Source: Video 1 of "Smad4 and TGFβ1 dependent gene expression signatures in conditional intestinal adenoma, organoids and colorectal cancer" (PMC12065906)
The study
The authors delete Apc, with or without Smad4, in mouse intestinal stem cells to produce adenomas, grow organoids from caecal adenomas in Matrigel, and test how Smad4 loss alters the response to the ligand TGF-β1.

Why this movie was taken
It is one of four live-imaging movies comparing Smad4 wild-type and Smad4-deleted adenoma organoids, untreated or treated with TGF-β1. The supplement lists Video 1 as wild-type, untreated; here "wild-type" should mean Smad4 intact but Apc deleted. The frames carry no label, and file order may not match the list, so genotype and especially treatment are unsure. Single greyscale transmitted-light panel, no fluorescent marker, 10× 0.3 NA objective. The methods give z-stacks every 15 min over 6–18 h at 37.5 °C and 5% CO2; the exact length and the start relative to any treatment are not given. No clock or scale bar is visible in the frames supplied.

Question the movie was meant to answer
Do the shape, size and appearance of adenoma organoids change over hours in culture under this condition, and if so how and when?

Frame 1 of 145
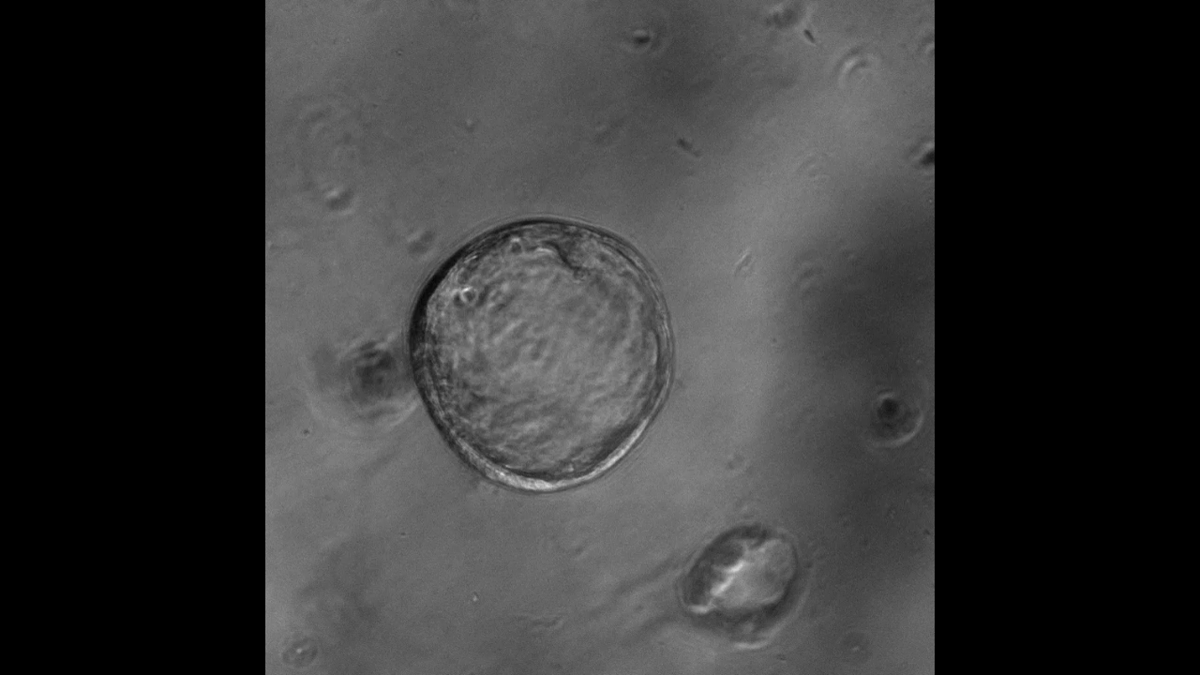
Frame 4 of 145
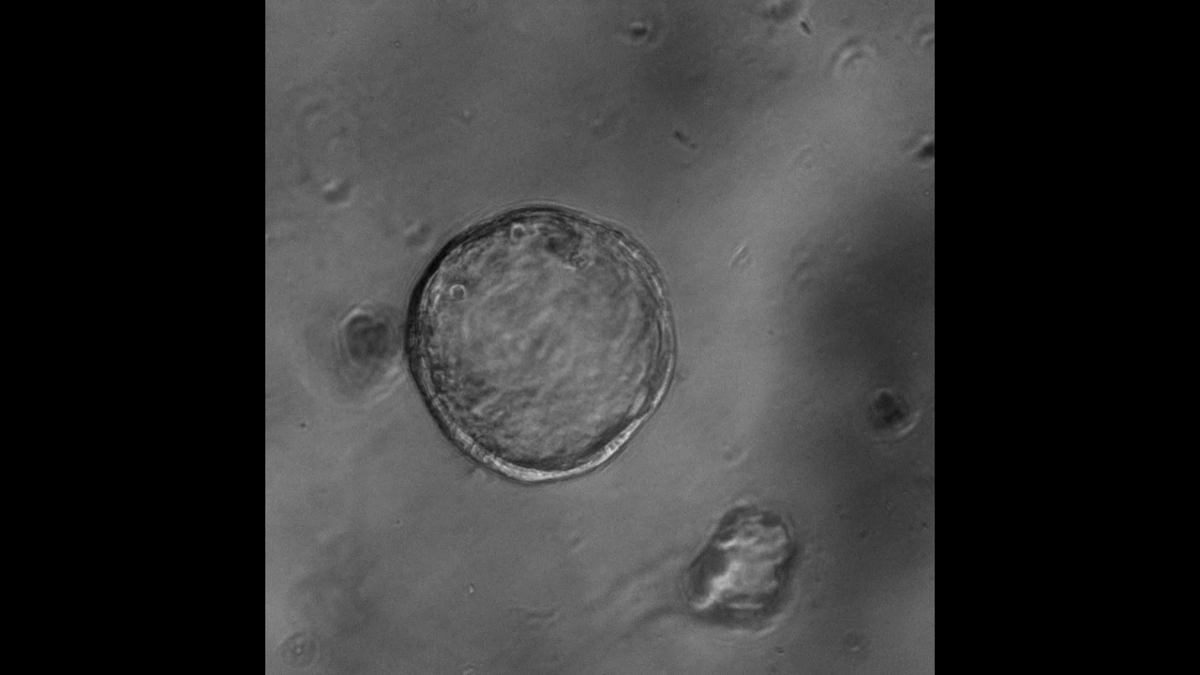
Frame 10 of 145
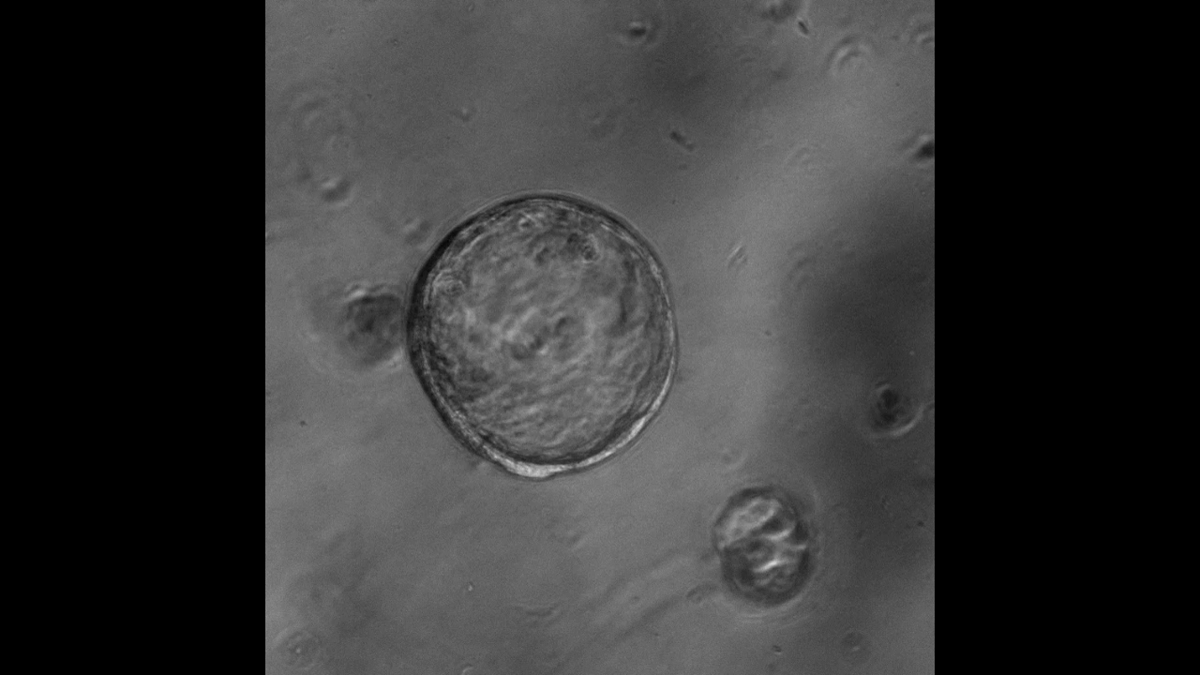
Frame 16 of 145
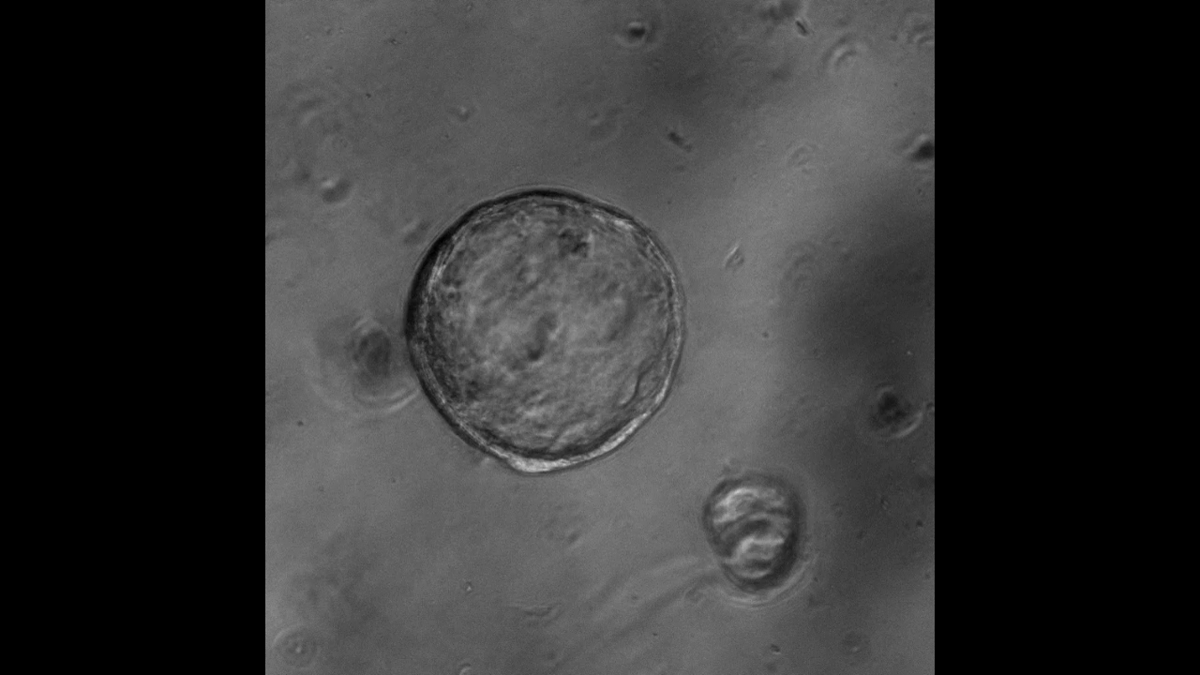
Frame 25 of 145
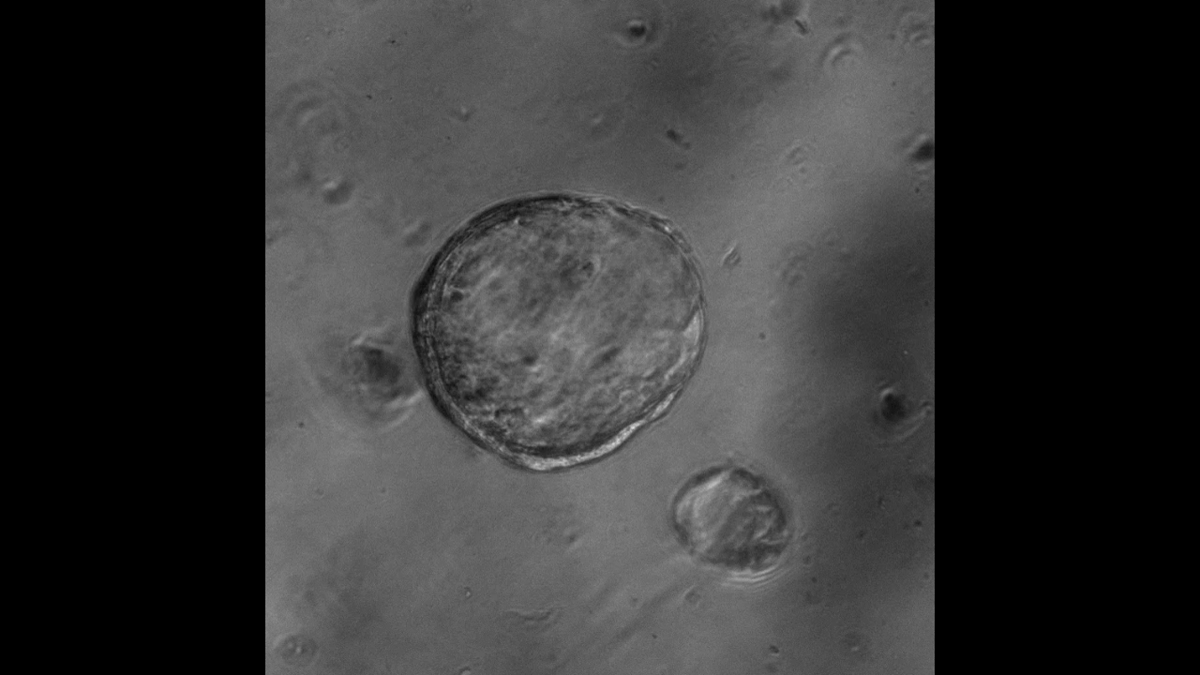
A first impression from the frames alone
The cyst swells, vents and holds, then refills and vents again without recovering. The frames show slow enlargement to about frame 25, an abrupt reduction by frame 29, a plateau, renewed enlargement to about frame 58-61, and a second collapse that continues through frames 62-79. Established knowledge: secretion into a sealed lumen can inflate epithelial cysts, and pressure-driven junction opening can cause cyclic deflation. The odd feature is that one cyst shows both kinds of response: it recovers from the first loss but not the second. Inference: the second failure may come with lost secretion, lost resealing or persistent contraction. A refill test could separate reversible venting from the start of irreversible decline.

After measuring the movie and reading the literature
Tumour cyst deflates, refills, then collapses for good
One hollow mouse intestinal tumour organoid suddenly shrank by about a quarter in estimated volume, stayed that size for about three hours, swelled most of the way back, then shrank again in steps and did not recover before filming ended.

Adenoma organoids are hollow epithelial balls that fill a sealed lumen, so size reflects filling minus loss. Nothing here labels fluid, junctions or dying cells: leak, resealing and death remain untested.

What is seen is secure for one cyst. The file holds 73 distinct images, 18 h at the published interval. Area rises 13% in about 3 h, falls 17.8% in one interval (f25 to f26), is flat for about 3 h, climbs 17% (f49 to f61), regaining about 77% of the loss, then falls 17.0% in one interval and keeps falling, to about half its starting area by f79. No refill follows in the last 10 h. Each first step is about nine times the usual step-to-step spread. Focus, drift, light and frame repetition do not explain it, and a small neighbour shrinks at another time.

The best reading is fluid loss through a breach that closes once, then a breach within a declining epithelium. Speed, the preceding swelling, the flat hold and the refill favour it. Several results limit it. Among five large cysts in four movies, all five drop abruptly, but only two were swelling beforehand; two were slightly shrinking and one flat. Movie 2 and this cyst drop again from well below peak size, so a simple pressure threshold cannot account for every step. Darkening began before the second drop, so that drop need not start the decline. A check for wall thickening was inconclusive. Contraction may contribute, especially late.

Only one of five cysts refilled substantially; the next best regained 5% of its loss. The recoverable-then-terminal sequence is therefore a single case.

Treatment is uncertain. Movies 1 and 3 are listed as untreated yet end collapsed, while untreated organoids in Fig. 2e and most in Supplementary Fig. 3b are round, and Methods describe the imaging as of TGF-beta-treated organoids. Mislabelling, imaging stress or field choice cannot be separated.

The paper reports retraction and apoptosis but no size trace or refill. Sudden collapse with re-expansion, and separately degeneration, are known in pancreatic and bile-duct organoids, with a rupture-and-resealing model; Hydra spheroids cycle likewise, and calcium removal collapses Apc-null adenoma organoids. What is left is one intestinal adenoma cyst showing a recovered drop and then an unrecovered one. Many cysts with dextran, junction labels and a forskolin refill would test whether lost resealing makes the difference.

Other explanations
1. Active contraction or TGF-beta-type retraction. For: the paper describes retraction, and Methods describe the live imaging as of TGF-beta-treated organoids; only 2 of 5 cysts swelled just before the first large drop; the second collapse has many steps. Against: the first drop ends in one interval, holds flat 3 h and refills. About 0.2 as sole cause of both drops; 0.45 as contributor to the second. Not tested (no actin or myosin signal).
2. Regulated absorption. Against: about 25% of volume in at most 15 min after steady swelling. About 0.04; not tested directly.
3. Focus, rotation, splice or z-slice change. Against: checks. About 0.03.
4. Field-wide osmotic or temperature step. Against: large and small cysts drop at different frames (f26/62, f32), as do two cysts of Movie 3 (f40-43, f80-82). About 0.03.
5. Imaging or culture stress, mislabelled treatment or chosen fields as the upstream cause of decline. All 5 of 5 large cysts end collapsed, including nominally untreated Movies 1 and 3; these cannot be separated here and are compatible with the best explanation.

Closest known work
Nearest: PMC7903752 (opened). Pancreas and bile-duct cancer organoids inflate, suddenly collapse and expand again; modelled as secretion, rupture and resealing; degeneration by shrinking is described separately. Same: both behaviours. Left as new: their succession in one Apc-deleted intestinal cyst (n = 1); only passages were read, so the succession may be present there.
PMC8664257 (opened): Hydra spheroids inflate, rupture, deflate and repeat; different organism and outcome.
PMC5342522 (opened): Apc-null adenoma organoids, live imaging; EDTA causes adenoma collapse in minutes to hours. Same organoid kind; induced, no refill in passages read.
PMC6993169 and PMC10546075 (search results only): spontaneous blastocyst collapse linked to poor outcome. Sebrell 2018 on gastric spheroid rupture seen only as a citation.

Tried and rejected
Frame padding, drift, focus, illumination and field-wide event as causes. First outline overshot the edge and was refined without changing the result. Movie 2 outlines after about f50 are unreliable (shed cells) and were ignored. Swelling before every first large drop: came out against (2 of 5). Fixed size threshold: against for later drops. Wall thickening by unwrapped rim profile: inconclusive. No jet or hole was seen at f26 or f62 (a check and frame views).

